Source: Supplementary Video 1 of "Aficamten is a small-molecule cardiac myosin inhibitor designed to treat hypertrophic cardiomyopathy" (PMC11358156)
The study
The authors examine how aficamten, a compound that acts on cardiac myosin and was developed with hypertrophic cardiomyopathy in mind, affects purified myosin, muscle fibres, heart cells and animals.

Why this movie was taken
It is the no-drug control (2% DMSO, labelled "No aficamten") of an in vitro motility assay; companion movies have 1, 10 and 100 µM aficamten. There are no cells. The glass coverslip was incubated with bovine cardiac heavy meromyosin (HMM, a two-headed myosin fragment), which is not labelled. The bright lines are actin filaments stabilised and labelled with phalloidin-Atto488, in buffer with 2 mM ATP, an ATP-regenerating mix and 0.3% methylcellulose. Single panel, greyscale, TIRF microscopy with a 100x objective. One frame per second for 1 min; the printed clock runs from 0 to 60 s. Scale bar 10 µm.

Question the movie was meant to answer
How do actin filaments behave on a cardiac myosin surface with ATP and no drug, as the reference for the aficamten movies?

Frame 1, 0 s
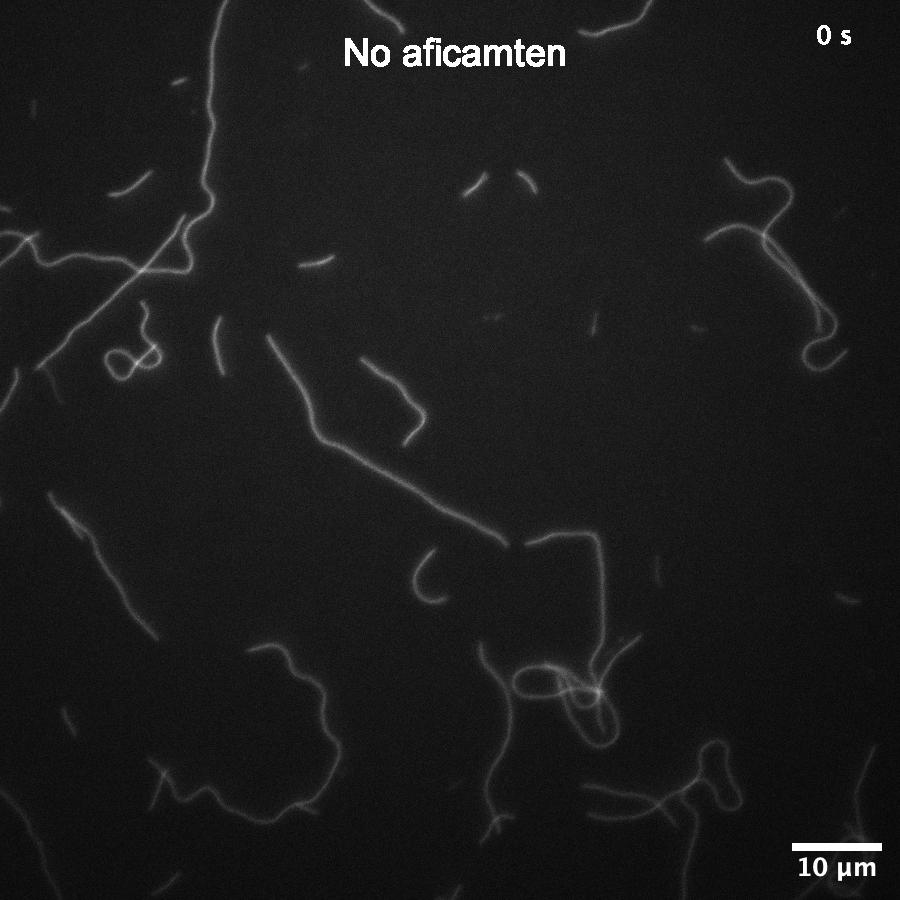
The system here is the heart's force generator cut down to two proteins and fuel. Unlabelled cardiac HMM coats the glass, and phalloidin-stabilised actin lies on top, so the motors can be followed only through the filaments they hold and push. From other work, each myosin head binds ATP and lets go of actin, hydrolyses the ATP, rebinds and swings its lever arm as phosphate leaves, then holds on until ADP leaves and new ATP arrives. Many heads working out of step should slide a filament along its own length, pointed end leading. Phalloidin prevents most growth and shrinkage, so displacement should report motor work. With 2 mM ATP and no drug, this movie sets the baseline for aficamten.

At 0 s the actin is already held close to the glass: filaments from about 2 to over 30 µm long are sharp along most of their length within the thin TIRF layer, kept there by HMM and probably also by methylcellulose crowding. Several are bent into loops only 3–4 µm across, tight for a polymer that stays roughly straight over about 10 µm. Motors pushing against a held-up front could do this, but so could the way filaments landed. One frame cannot show sliding, its direction or its speed.

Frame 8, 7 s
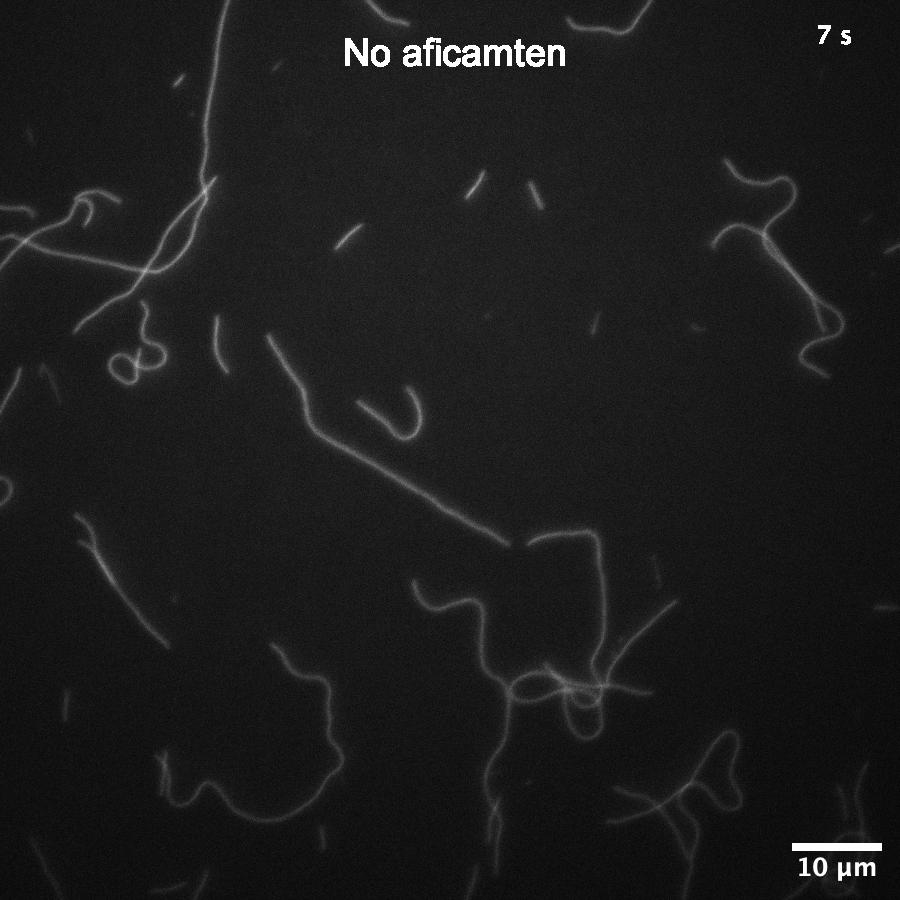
The HMM heads are cycling through ATP and driving actin along its own length. The long, nearly straight filament near the tangle of long filaments advances about 5–6 µm in 7 s at both its tip and tail, roughly 0.8 µm/s. Neighbours head other ways, so each filament's polarity probably sets its direction, rather than flow.

The hooked filament swings its leading tip through a U-turn about 4–5 µm wide, and its rear follows the same track at about 0.9 µm/s. Probably the free tip wanders until the next heads bind it, and those behind push the body along. This shows that a blocked front is not required for a tight bend. The long kinked filament straightens as its slack is drawn out, a sign of tension.

Between 4 and 5 s the C-shaped filament and the long one below it become one continuous filament. The visible ends had been extending toward the dark gap while the far front also advanced, so this is most likely one filament whose middle was lifted beyond the thin TIRF layer and then landed on the motors, rather than two joining.

Motion is uneven. The thickest long filament, perhaps a bundle, keeps its ends, and the figure-of-eight beside the tangle hardly advances. Inactive, ATP-insensitive heads may be holding them. The looped filament below the right-angled one, in contrast, feeds its front out by about 5 µm.

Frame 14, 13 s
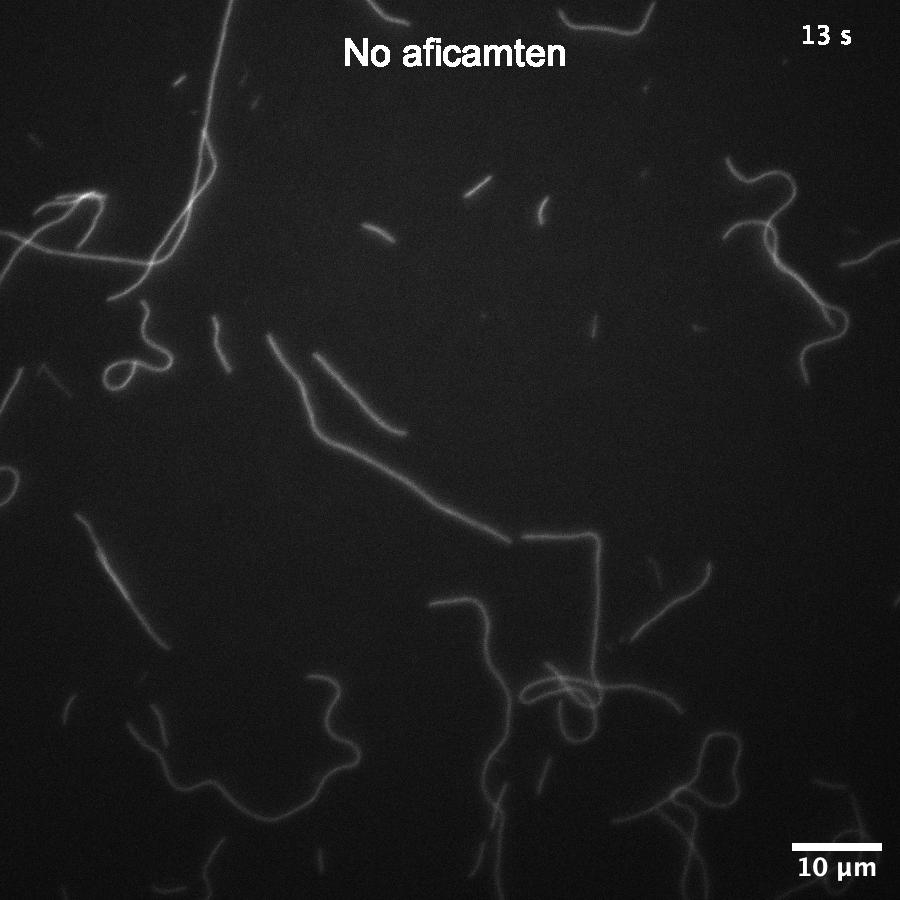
The cardiac HMM heads keep sliding actin at a steady pace, with no sign of fatigue or fuel loss. The hooked filament runs out of its U-turn and straightens, its tip and tail covering about 6–7 µm in 6 s, and the tangle's mobile filament has both ends advancing about 5 µm, its tip crossing a neighbour. A filament only about 3–4 µm long moves at roughly 0.7 µm/s, not far below these. That fits the view that detachment, set largely by ADP release, limits unloaded speed more than head number, although work with skeletal myosin gives attachment a share too (PMC8560993). The short filament also veers about 70°, probably because few heads steer it.

Other filaments remain held. The thick one only flexes in place. The figure-of-eight keeps one end fixed but draws its free end back out of one loop, leaving a single loop, probably as bent actin recoils. One short filament pivots about a fixed end, suggesting a single strong attachment. In the tangle of long filaments, a front that had curled through a hook stops from about 10 s, roughly 1 µm short of the held filament ahead, so a surface attachment may have caught it. The right-angled filament's arms draw straight around a sharp corner, probably because it is pinned there while active heads pull it taut.

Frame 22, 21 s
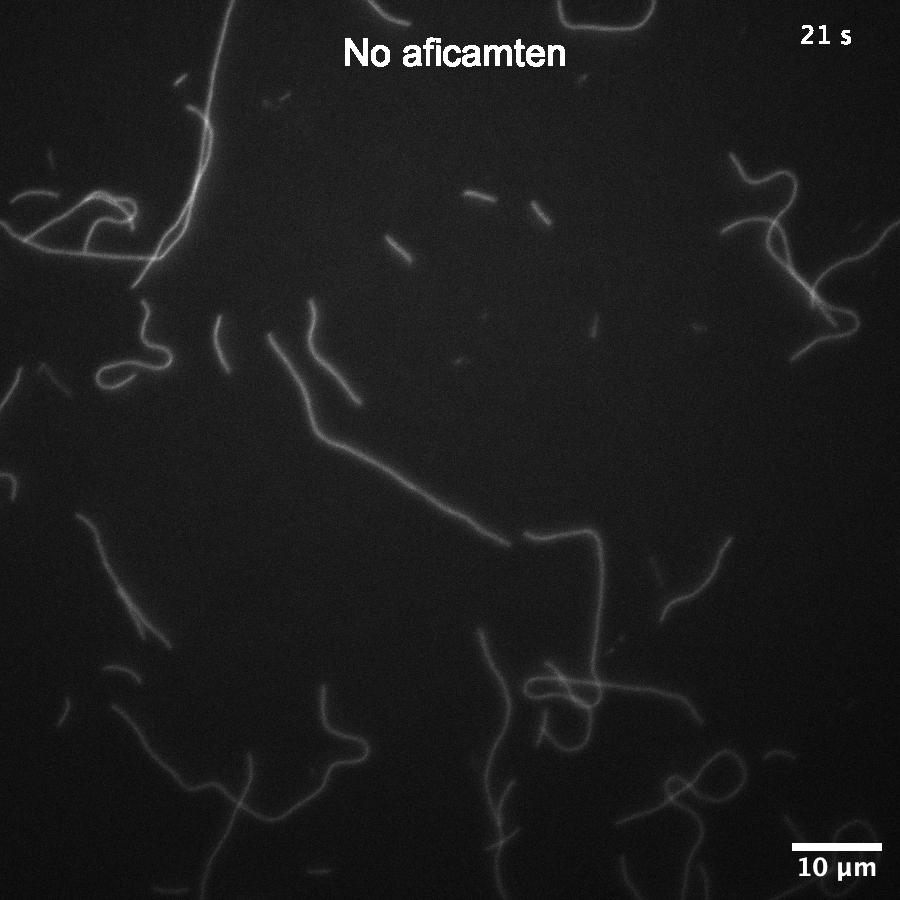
The cardiac HMM heads still slide actin, but speed now varies clearly between filaments. One filament runs past the held thick one at about 0.75 µm/s, its front bending into a new heading and its body following. Another crosses a long filament that itself creeps at only about 0.2 µm/s, the crossing tip covering roughly 9–10 µm in 8 s. A filament about 4 µm long gains only about 3 µm while turning, and the one running up beside a stationary long filament is similarly slow. Motor turnover probably sets the upper speed, while sticky heads, or too few heads, slow individual filaments.

On a held, straight filament, a bright stretch moves along and forks off as a free end. It was therefore probably a second, shorter filament gliding past. In the tangle, the filament about 5 µm long that has been gliding toward the edge of the field since the start slides past another moving the opposite way and comes out free, its length unchanged; it was overlapping, not severed. Beneath them, the hooked filament's front still does not advance while its rear is drawn in, and the body starts to fold, probably because motors keep pushing against the stopped front.

Two short filaments mainly rotate, one about an unmoving end. The right-angled filament stays put but its corner softens, so the tension inferred earlier is not constant.

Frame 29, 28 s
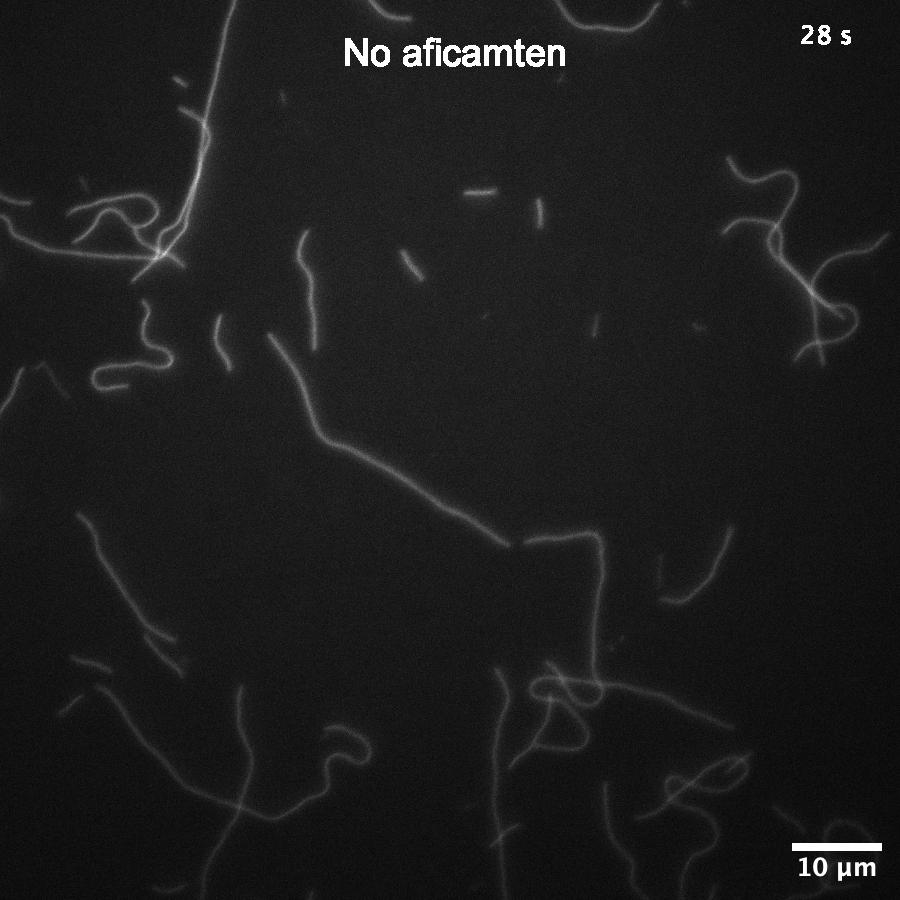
The cardiac HMM heads still have fuel and keep sliding actin, the fastest filaments now at about 1 µm/s. The filament beside the held thick one travels 7–8 µm in 7 s, both ends keeping pace, so it is translated rather than growing or shrinking. In the tangle, a mobile filament threads its front across the held filaments and emerges beyond them; on the opposite side of the field, another crosses a held pair by about 6 µm. Crossings therefore need not stall the motors.

The forked short filament is now fully separate while its longer partner remains, supporting gliding past over severing. Slow filaments are not all fixed: the long creeping filament that was crossed draws its rear in about 3 µm and advances its front about 2.5 µm, so weak or partly opposed motor drive is moving the whole of it. In the tangle, the filament with the stopped front has its rear drawn in by another 5–6 µm and its fold grows. In the other tangle, below the right-angled filament, a front advances about 3–4 µm while the loop behind it narrows, as if motors on the front were pulling the slack out.

The thick filament stays put. The former figure-of-eight loses its last loop, probably by elastic recoil of its free end, and two short filaments mostly rotate.

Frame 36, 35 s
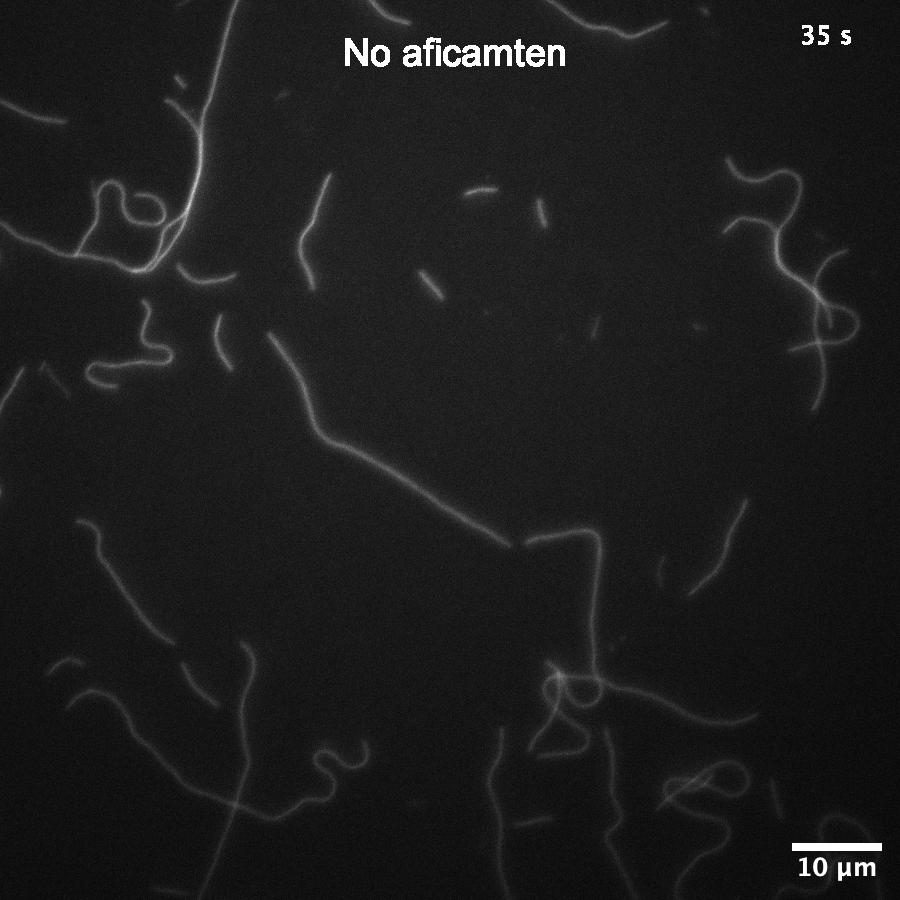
The cardiac HMM heads are still working at full pace, and polarity alone seems to set direction. Two nearly parallel filaments about 12 µm apart slide oppositely, which liquid flow could not do: one withdraws its rear by about 6.5 µm in 7 s, while the other advances its front about 6 µm in the first 5 s, near 1.2 µm/s. That front then stops at about 33 s, and a bend is already forming behind it. The filament beside the thick one again moves both ends nearly 7 µm, close to 1 µm/s, whereas a short one makes only about 0.4 µm/s.

In the tangle, the mobile filament pulls its tail clear, so the crossing did not trap it. Its folded neighbour behaves differently: its rear is drawn in about 7 µm while its front, stopped since about 10 s, still does not advance, and the body between bulges into a taller arch. Motors are probably pushing actin into a stalled front and buckling it. The held filament reaches that front only near the end of the interval, so it was probably not the first obstacle; from now on part of the front could be hidden along it.

The thick and right-angled filaments remain held.

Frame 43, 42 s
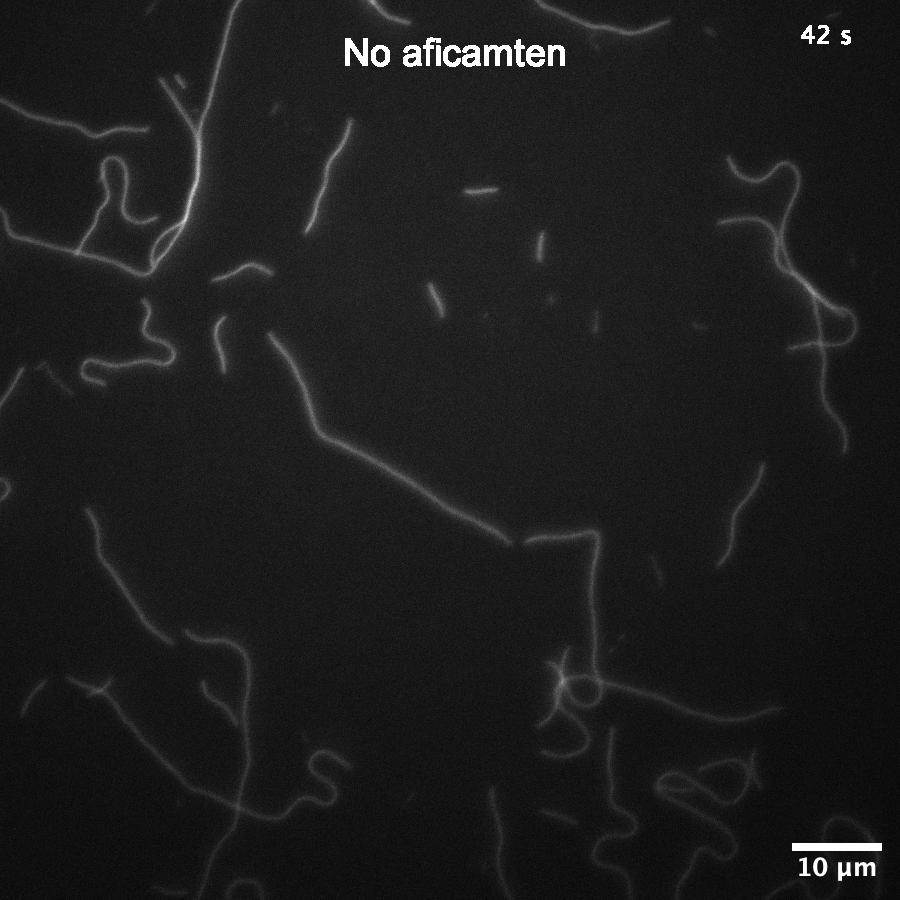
The cardiac HMM heads still deliver full-speed sliding, and where a front stalls, their push bends actin. The filament that was advancing opposite its parallel neighbour now keeps its tip in place while the body behind folds into deep waves, as expected if a strong attachment stops the front and heads further back keep working. The neighbour withdraws its rear another 6.5 µm. In the long-filament tangle, the arched filament's rear is drawn in about 5 µm and its arch rises nearly 3 µm. The taller arch takes up roughly that length, which favours a stalled front over one hidden along the held filament.

Elsewhere motion is free. A front entering beside that tangle covers about 9 µm, or 1.3 µm/s, the fastest so far, and the filament beside the thick one moves both ends about 6.5 µm. In the tangle opposite, one filament advances its tip nearly 6 µm as its tail disappears into the crossing. The thick filament stays held, and the right-angled filament's corner sharpens again, probably as tension returns.

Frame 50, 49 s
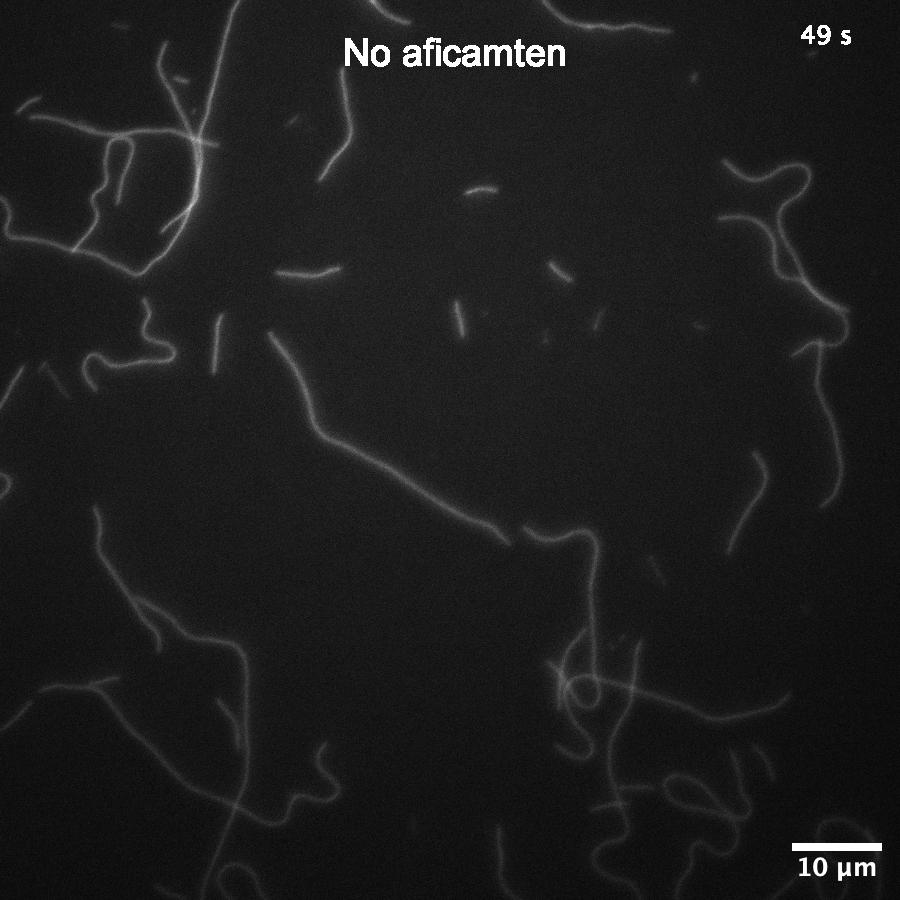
The cardiac HMM heads still drive full-speed sliding, and a stalled filament can break free. The deeply folded filament noted at 42 s now appears to advance its front about 10 µm in 7 s, roughly 1.4 µm/s, with its front half straighter. The attachment probably gave way, and recoil of the bent actin may have added to motor-driven sliding. Its opposite-moving neighbour withdraws its rear another 4 µm. In contrast, the arched filament still seems blocked where it meets the held filament: its free rear is drawn in about 4–5 µm, its arch rises 2 µm and the stretch nearer the front crumples.

Unblocked filaments match the earlier pace. One about 7 µm long moves both ends 7 µm, another crosses the held bundle beside the arch, and in the opposite tangle the tail that had vanished into a crossing emerges clear. Filaments of about 3 µm manage only 3 µm while reorienting, probably steered by few heads. The thick filament remains held; the right-angled one slackens again.

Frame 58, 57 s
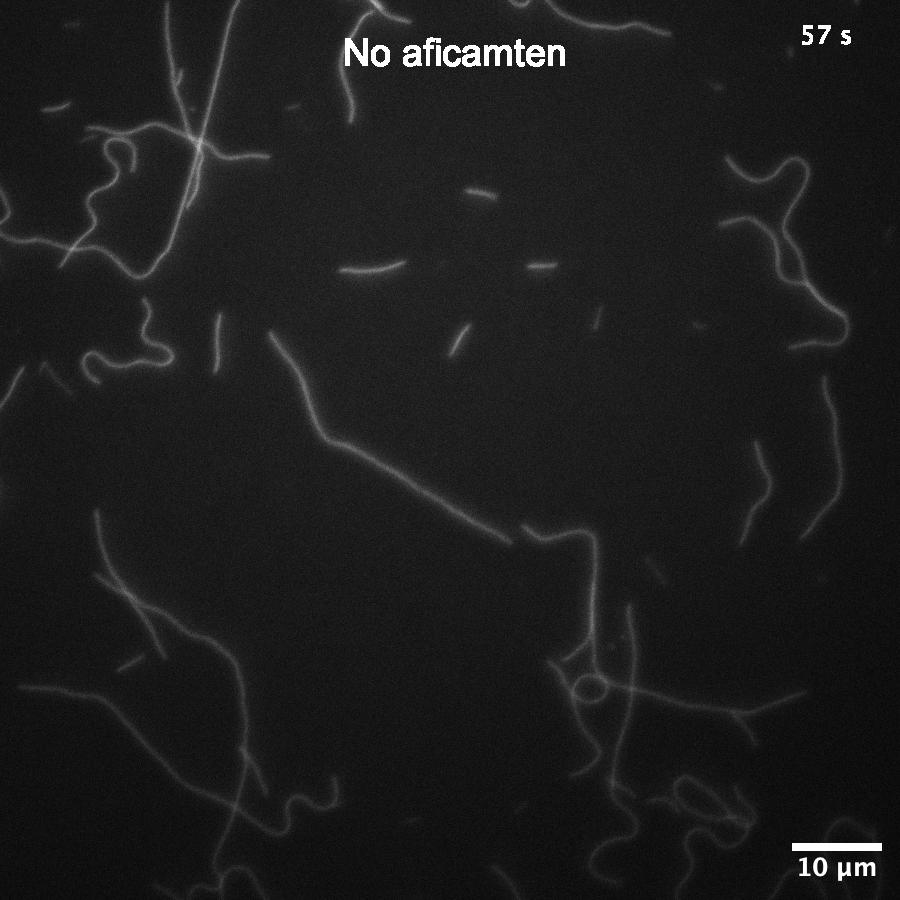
The cardiac HMM heads still have fuel near the end of the minute, and the arched filament's stall finally gives way. Its front now emerges about 2–3 µm beyond the held filament while its rear is drawn in another 4 µm or so and the arch no longer rises. The obstacle was therefore temporary; continued pushing from behind probably helped the front past it.

Free filaments keep the baseline pace: the one about 7 µm long again moves both ends 7 µm (0.9 µm/s), and the filament crossing the held bundle advances tip and tail about 6 µm. A slower one pulls clear of the looped filament across the field at about 0.5 µm/s. A short fork on a long filament has become a free fragment about 3 µm long, probably another gliding neighbour.

Two short filaments mostly turn. The thick filament stays held, and the right-angled one's corner sharpens again, suggesting that motors repeatedly load its anchor.

